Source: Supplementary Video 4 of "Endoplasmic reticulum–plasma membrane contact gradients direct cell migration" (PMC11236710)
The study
The authors use human retinal pigment epithelial cells (RPE-1) to examine how sites where the ER lies close to the plasma membrane are arranged in migrating cells, and whether they matter for migration.

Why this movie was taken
It is an optogenetic test in a single migrating cell. The cell stably expresses two constructs: CRY2–SEC61β–mCherry in the ER (caption: cyan; in the frames it runs from blue to green-yellow, apparently with intensity) and CAAX–CIBN–iRFP at the plasma membrane (magenta). Blue light makes CRY2 bind CIBN and oligomerise, a tool meant to join ER and plasma membrane locally. From time 0, a manually chosen region at the cell's front was lit with a 488 nm laser every 2 s; the region is not marked in the frames shown. Images every 30 s for 40 min; the printed clock runs from -10 to 30 min. Scale bar 10 µm.

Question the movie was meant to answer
Does local blue light at the front change the distribution of the ER construct, the cell's shape or its movement, and if so when and where?

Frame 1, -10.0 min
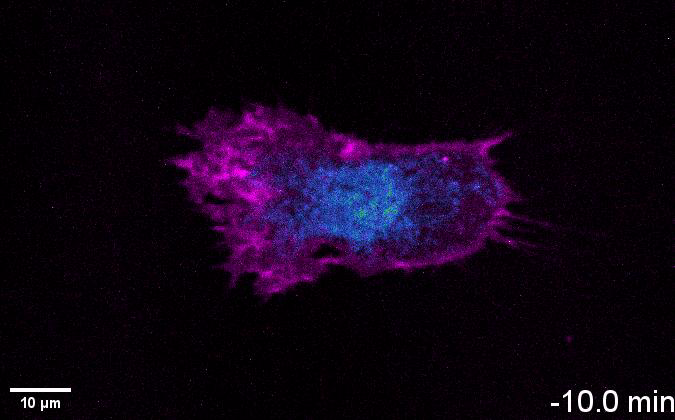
This RPE-1 cell is polarised for migration before any blue light has been given. Its plasma membrane, reported by CAAX–CIBN–iRFP, spreads into a broad, ragged lamella at one end, with bright patches that are probably ruffles or folds where membrane is stacked. The opposite end is narrower and trails thin fibres, probably retraction fibres still stuck to the substrate, so the lamella is most likely the front; a single frame cannot confirm movement.

The ER, reported by CRY2–SEC61β–mCherry, is densest in a central mass in the cell body. This is probably perinuclear ER, although the nucleus is unlabelled and shows no clear ER-free outline within that mass. The ER thins toward both ends and is barely detectable in the outermost 10 µm or so of the lamella. In migrating cells generally, actin polymerisation pushes such a front outward, while ER follows along microtubules. Where ER comes within tens of nanometres of the plasma membrane, contact sites can exchange lipids, regulate calcium and let ER-bound enzymes such as the phosphatase PTP1B act on membrane signalling (PTP1B meets Src at the membrane next to the substrate, PMC3372476). Overlap at this resolution does not prove contact.

In darkness, CRY2 should bind CIBN little. Illuminating the front asks whether forced tethering there draws in ER and whether protrusion then persists, stalls or reverses. The ten minutes before light serve as this cell's own baseline.

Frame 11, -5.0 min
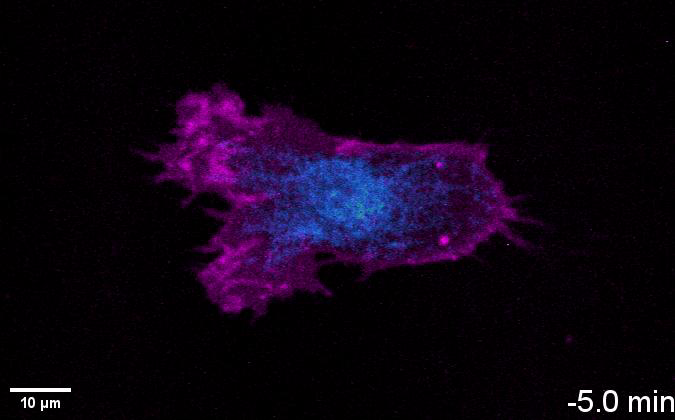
The cell is migrating, which confirms that the broad lamella is its front: over five minutes in the dark the foremost tip advances roughly 4–5 µm, while the spike at one rear corner retracts and the rear fibres shorten. Protrusion is uneven. A small slit in the front opens into a cleft, leaving two lobes that keep extending while the edge between them falls behind. Competing zones of Rac- and Arp2/3-driven actin assembly probably produce this split, with weak adhesion or contraction holding back the middle; neither is labelled here.

The ER follows. Its dense central mass shifts forward by a few micrometres, and sparser ER enters the base of both lobes, most clearly the leading one, yet stays scarce at the outermost edge. ER advance therefore needs no light-induced tether, and later forward movement must exceed this baseline to count as a response.

Round CAAX–CIBN–iRFP spots toward the rear are probably macropinosomes or endosomes.

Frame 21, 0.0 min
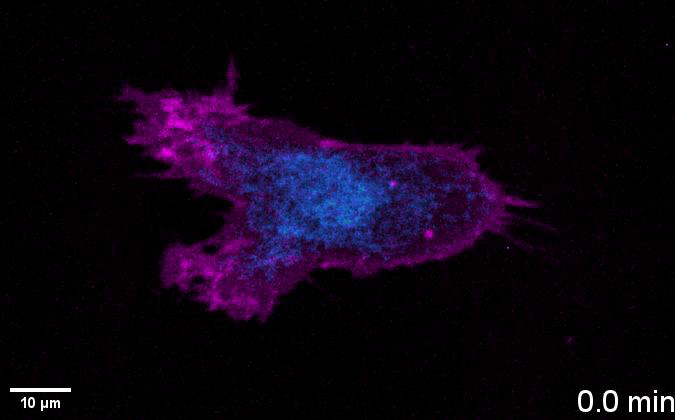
The cell enters its illumination period with two competing fronts, and everything in this interval happened before light. Both lobes advance roughly 4–6 µm, while the edge between them stays almost where it was, so the cleft deepens mainly because the lobes grow past it. The smaller lobe first sends out thin projections, then fills in as a rounded sheet by time 0, leaving gaps behind it; actin-driven protrusion probably outpaces attachment and filling there. The outer flank at the base of the leading lobe draws in.

The rear end barely moves, so the cell lengthens. Its strong adhesions may be holding while tension builds, although myosin and adhesions are unlabelled.

The dense ER moves about 2 µm forward and its brightest core softens. ER fingers lengthen into both lobe bases but lag behind the newest edge, especially in the smaller lobe. One CAAX–CIBN–iRFP spot travels several micrometres inward, largely in one quick step, supporting an endocytic vesicle carried along microtubules, probably by dynein.

Splitting, lobe extension and slow ER advance are therefore baseline behaviour, not light responses.

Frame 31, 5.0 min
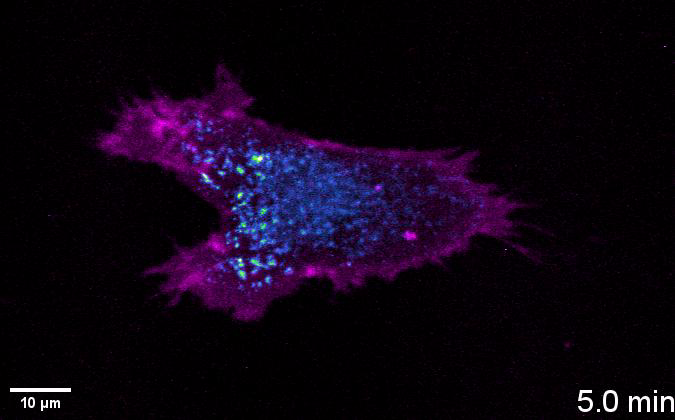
Blue light has redistributed the ER construct within 30 s: smooth CRY2–SEC61β–mCherry signal breaks into puncta across both lobe bases and behind the cleft. These brighten and partly coalesce over the next minutes, drifting forward by only about 1 µm. This abrupt, front-biased change has no counterpart in the dark baseline. It fits CRY2 binding CIBN and oligomerising, probably pinning ER to the plasma membrane. CRY2 clustering alone could contribute: on ER membranes in COS-7 cells, CRY2 forms clusters within 100 s of light pulses given every 2 s (PMC5601944). CAAX–CIBN–iRFP shows no clear matching puncta, except where one elongated cluster forms against a membrane-rich patch at the cleft edge at about 4 min.

The central ER dims by about a third while the cell's total ER signal hardly changes, so mobile SEC61β probably moves into the clusters and bleaching adds little. By 5 min weaker graininess extends rearward, suggesting that activated CRY2 or stray light spreads beyond the region.

Protrusion has not reversed. The leading tip gains 5–6 µm by 4 min, then draws back about 2 µm, while its membrane-rich ruffles fade. The cleft edge, nearest the clusters, even advances 1–2 µm, and one flank of the body bulges outward. Slower protrusion or weaker ruffling could follow tethering, but lobe competition could explain it too.

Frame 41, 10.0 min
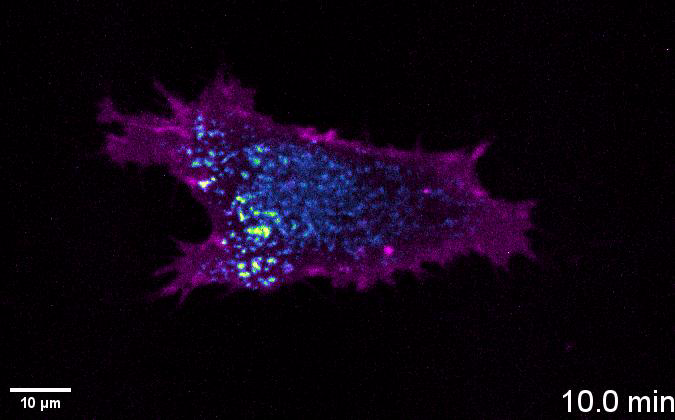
The cell's front has stalled and its rear has begun to protrude, the first sign that polarity may be reversing. The leading tip slips back about 2 µm by 9 min and then recovers, for no net advance against roughly 4–6 µm per five minutes in the dark, and its lobe becomes spiky; the smaller lobe loses 4–5 µm along its outer flank. The ER in the cell body, which crept about 2 µm forward in each dark five minutes, now stops advancing too, so the whole cell has halted and not only its edge. From about 8.5 min the tapered rear spreads into a blunt sheet, gaining 3–4 µm over its former retraction fibres. A new Rac/actin zone probably drives this, freed as the front weakens, although no signalling is labelled.

ER clusters persist and merge, most strongly behind the cleft and in the smaller lobe's base, as expected if CRY2 keeps oligomerising. The cluster at the cleft edge still coincides with strong CAAX–CIBN–iRFP, consistent with tethering, but a membrane fold could also explain it. Clusters do not advance into the outer lobes.

Loss of frontal protrusion follows ER clustering by minutes, suggesting an indirect effect of tethering. Spontaneous repolarisation and light stress remain possible in this single cell.

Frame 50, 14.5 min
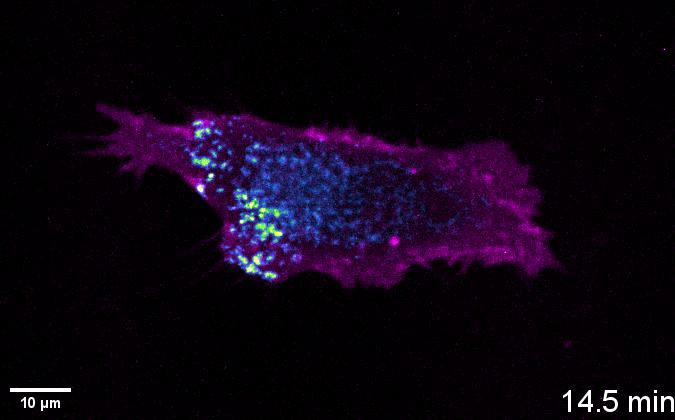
The cell's polarity is reversing: its former front collapses while its former rear becomes a broad, ruffling lamella. By about 12 min the new sheet has gained some 7 µm, filling the concave rear margin. Its tip then withdraws about 4 µm as a CAAX–CIBN–iRFP-rich ridge sweeps inward, probably a ruffle folding back where actin outpaces adhesion, before the sheet broadens again beside it.

The smaller front lobe retracts about 11 µm, mostly between 11 and 13 min, leaving thin retraction fibres. The leading lobe's outer flank then collapses, reducing it to a narrow, spiky process whose tip barely moves, probably held by adhesions. Rho–myosin contraction may drive this, but the new front came first and could also draw away actin and membrane.

ER clusters stay nearly in place, though the largest breaks into smaller pieces. They now border the edge because the membrane withdrew to them; the withdrawal largely stops there, consistent with tethered ER marking the boundary, though not proof.

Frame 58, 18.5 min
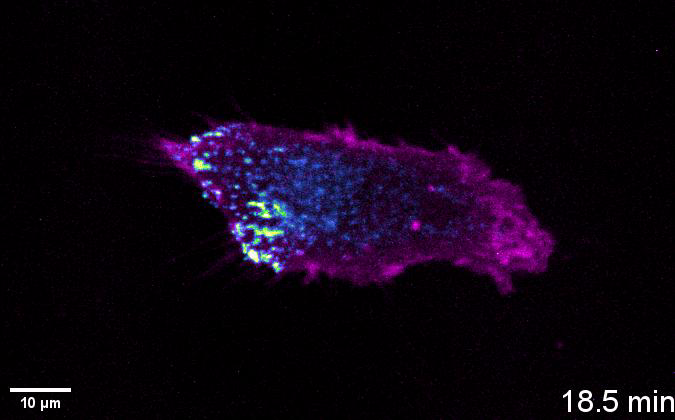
The cell finishes withdrawing most of its original front and becomes a compact cell with a ruffling opposite end. The narrow remnant of the leading lobe shortens slowly until about 16.5 min, then quickly, losing roughly 10 µm in all and leaving thin retraction fibres. Its adhesions were probably failing under contractile pull, although neither adhesions nor myosin is labelled.

The new front makes almost no net advance. A flat sheet spreads at its tip by 16 min, then folds back within a minute or so, and the broad sheet that had opened beside the tip withdraws by several micrometres. CAAX–CIBN–iRFP concentrates at this end, with ring-like folds by 18.5 min, probably circular ruffles or macropinocytic cups formed by vigorous actin assembly with poor attachment. Polarity has reversed, but the cell has mostly shortened rather than moved away: the ER in its body shifts only about 1 µm toward the new front.

Most ER clusters shift no more than that as the membrane withdraws almost to them; some form an arc along the edge and others become elongated. Tethering could anchor them there, but clusters simply left behind by retracting membrane would look similar.

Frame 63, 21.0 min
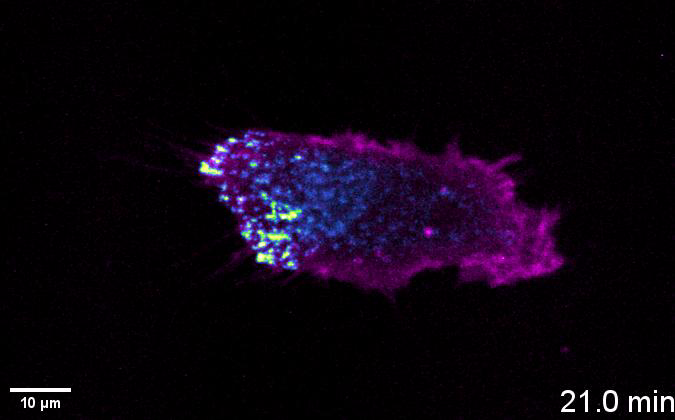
The cell completes withdrawal of its original leading lobe and becomes a blunt-ended cell with a restless opposite front. The last membrane tip shortens by about 5 µm, fairly steadily, leaving thin retraction fibres, and its edge now lies at the bright ER clusters that cap this end. Relative to debris on the substrate, the clusters move less than 1 µm, at the tip and in the former smaller lobe alike, while those at the tip brighten together. The membrane has therefore withdrawn to nearly stationary clusters. Tethering to a membrane region held by the substrate would explain this, but so would ER that is simply not pulled until the edge reaches it.

At the new front, the ring-like folds disappear, a rounded sheet advances about 2 µm by 20.5 min, and its edge then becomes ragged and partly withdraws. Beside it, a shoulder spreads by several micrometres and sprouts spikes. Competing actin assembly zones with weak adhesion probably explain these short cycles. A CAAX–CIBN–iRFP vesicle moves 1–2 µm toward this end, but the diffuse central ER hardly moves, so the body has not clearly begun to follow. ER remains sparse in the outer ruffles, much as it was in the original lamella.

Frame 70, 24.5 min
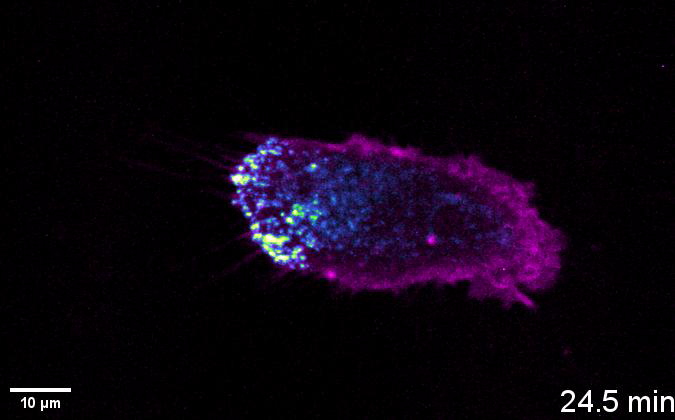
The cell is now pulling its former front in as a new rear, so the reversal shortens it from behind while the body barely follows. The tip capped by ER clusters moves inward by about 5 µm, nearly half of it between 22 and 23 min, and leaves long retraction fibres. This slow-fast-slow course suggests adhesions giving way under actomyosin tension, though neither is labelled.

The ER clusters now travel inward with the edge, about 5 µm at the tip but nearer 1 µm elsewhere, and pack into an arc. They are therefore not a fixed barrier; tethering to moving membrane fits, but so does simple sweeping by the cortex. The cluster behind the arc dims and fragments, perhaps as oligomers rearrange or leave the focal plane.

At the new front, the notch and concave flank fill in, making one broad lamella, while a flank process narrows to a spike. The furthest edge makes no net gain, so the cell shortens by about 5 µm. The diffuse central ER shifts by only about 0.5 µm toward this end, and ER nearer the lamella hardly moves, so the cell is compressing from its rear rather than gliding forward.

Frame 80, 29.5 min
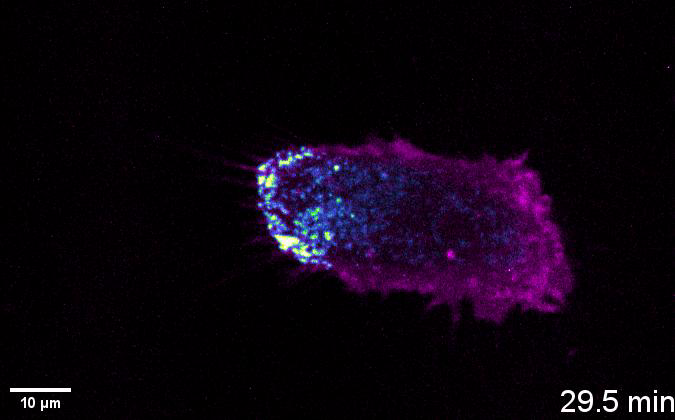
The cell keeps pulling its cluster-capped rear forward while the new lamella makes a small net gain, so it shortens further and its body follows only slightly. The rear tip moves inward by 3–4 µm, slowly until about 28.5 min and then by nearly 2 µm within the next minute, as expected if adhesions release under actomyosin tension. The diffuse ER moves up to 1 µm the same way, and a round ER-lined void near the lamella, perhaps the underside of the nucleus or a vacuole, stays almost still. A CAAX–CIBN–iRFP vesicle travels about 3 µm, which may be its own transport. Motion therefore fades from rear to front: early translocation at most, and mainly compaction.

The lamella widens by several micrometres, but its tip still cycles: a pointed sheet extends at 27 min, rounds out, folds back by 28.5 min, then re-extends, leaving about 1 µm gained. Actin assembly probably still outpaces adhesion.

The ER clusters pack into a thin rim along the rear edge, and its largest members brighten and merge. They travel with the retracting membrane, which fits tethering, though cortical sweeping remains possible. Reversal follows frontal ER clustering in this cell, but without an untethered, illuminated control it cannot establish cause.

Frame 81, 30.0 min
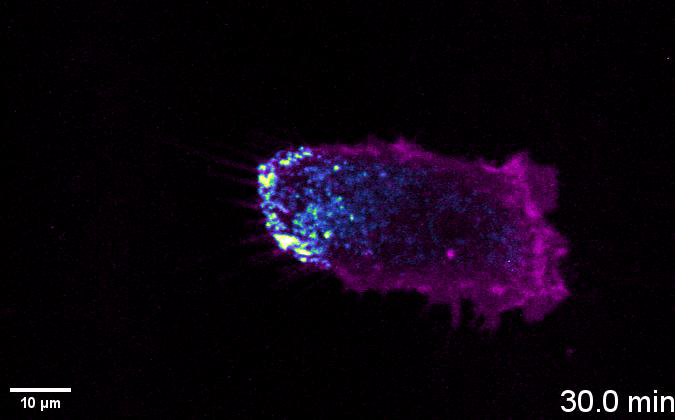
The reversed cell ends the movie still protruding at its new front, by patches rather than as one sheet. At one corner, where a spike stood, a thin flat sheet extends about 3–4 µm within 30 s, while CAAX–CIBN–iRFP stays concentrated in a ridge near the previous edge. Fresh Rac/Arp2/3-driven actin assembly probably pushes this sheet out, perhaps helped by unfolding of ruffle membrane; actin is unlabelled. The neighbouring edge draws back by 1–2 µm, leaving a notch, and the furthest tip makes no net gain. The opposite corner's thin process fills into a small lobe.

The rear tip, its ER clusters and the CAAX–CIBN–iRFP vesicle barely move, so the body pauses, consistent with the stepwise rear release seen earlier.

By 30 min the clustered ER still marks the former front, now the rear, while ER stays scarce in the active lamella. In this cell, then, ER clustering came first, frontal stalling followed within minutes, then reversal. That order supports but does not prove that tethering suppresses protrusion.

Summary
A migrating cell keeps one end protruding, probably by Rac-driven actin assembly, and the other retracting under myosin tension, while ER follows from the cell body. From -10 to 0 min, in the dark, this cell advances and its front splits into two lobes; smooth ER creeps forward into the lobe bases but stays scarce at the edge. Within 30 s of blue light, CRY2–SEC61β–mCherry gathers into puncta there, consistent with CRY2 binding CIBN and oligomerising. The leading tip peaks at 4 min and makes no net advance between 5 and 10 min, when the body ER stops creeping forward too; the former rear begins spreading at about 8.5 min. The smaller lobe collapses mainly at 11–13 min and the leading lobe withdraws by about 21 min, leaving retraction fibres. After 21 min the ER clusters move inward with the retracting edge and pack into a rim, while the central ER shifts only 1–2 µm toward the new lamella. By 30 min the original tip has withdrawn about 26 µm and polarity has reversed, mostly by shortening.

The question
The movie answers partly. Redistribution of the ER construct is clear: smooth at -10 min, clustered at the front by 5 min, beginning within 30 s of light. Shape and direction also change clearly: the front stalls by 10 min, both ends have changed roles by 14.5 min, and the old front is pulled in as a rear by 24.5–30 min. Net movement of the body in the new direction is small so far. Cause is unresolved. The front had already split before light, and no untethered illuminated control is shown. RPE-1 cells can reverse without any light tether: in another movie of this study, one does so at the end of a stripe. Light stress could also contribute, since blue light alone alters motility in other cells (PMC8718804). Contact itself is unproven, because CRY2 can cluster on its own (on ER membranes within 100 s in COS-7 cells, PMC5601944) and this resolution cannot measure the ER–plasma membrane gap.

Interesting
First, the former rear starts spreading at 8.5 min, before the old lobes collapse. Stalling may release actin regulators or lower membrane tension, letting a second front win. In the stripe-end reversal, by contrast, the old front withdraws for over 20 min before a new one appears. The order is clear, the mechanism a guess; Rac and tension reporters, with local light placed elsewhere, would test it.

Second, ER clusters largely hold position until about 21 min, even as membrane withdraws to them, then travel with the retracting edge and compact (24.5, 30 min). Tethered ER may ride on membrane or cortex, or simply be swept. I am confident of the movement, not of attachment; TIRF or electron microscopy, and CRY2-ER without CIBN, would help separate these.

Third, the new lamella repeatedly extends and folds back, with ring-like CAAX–CIBN–iRFP folds at 18.5 min and little net gain. Weak adhesion or macropinocytosis could explain this; I am moderately confident the rings are circular ruffles. Actin and paxillin markers plus dextran uptake would test both.

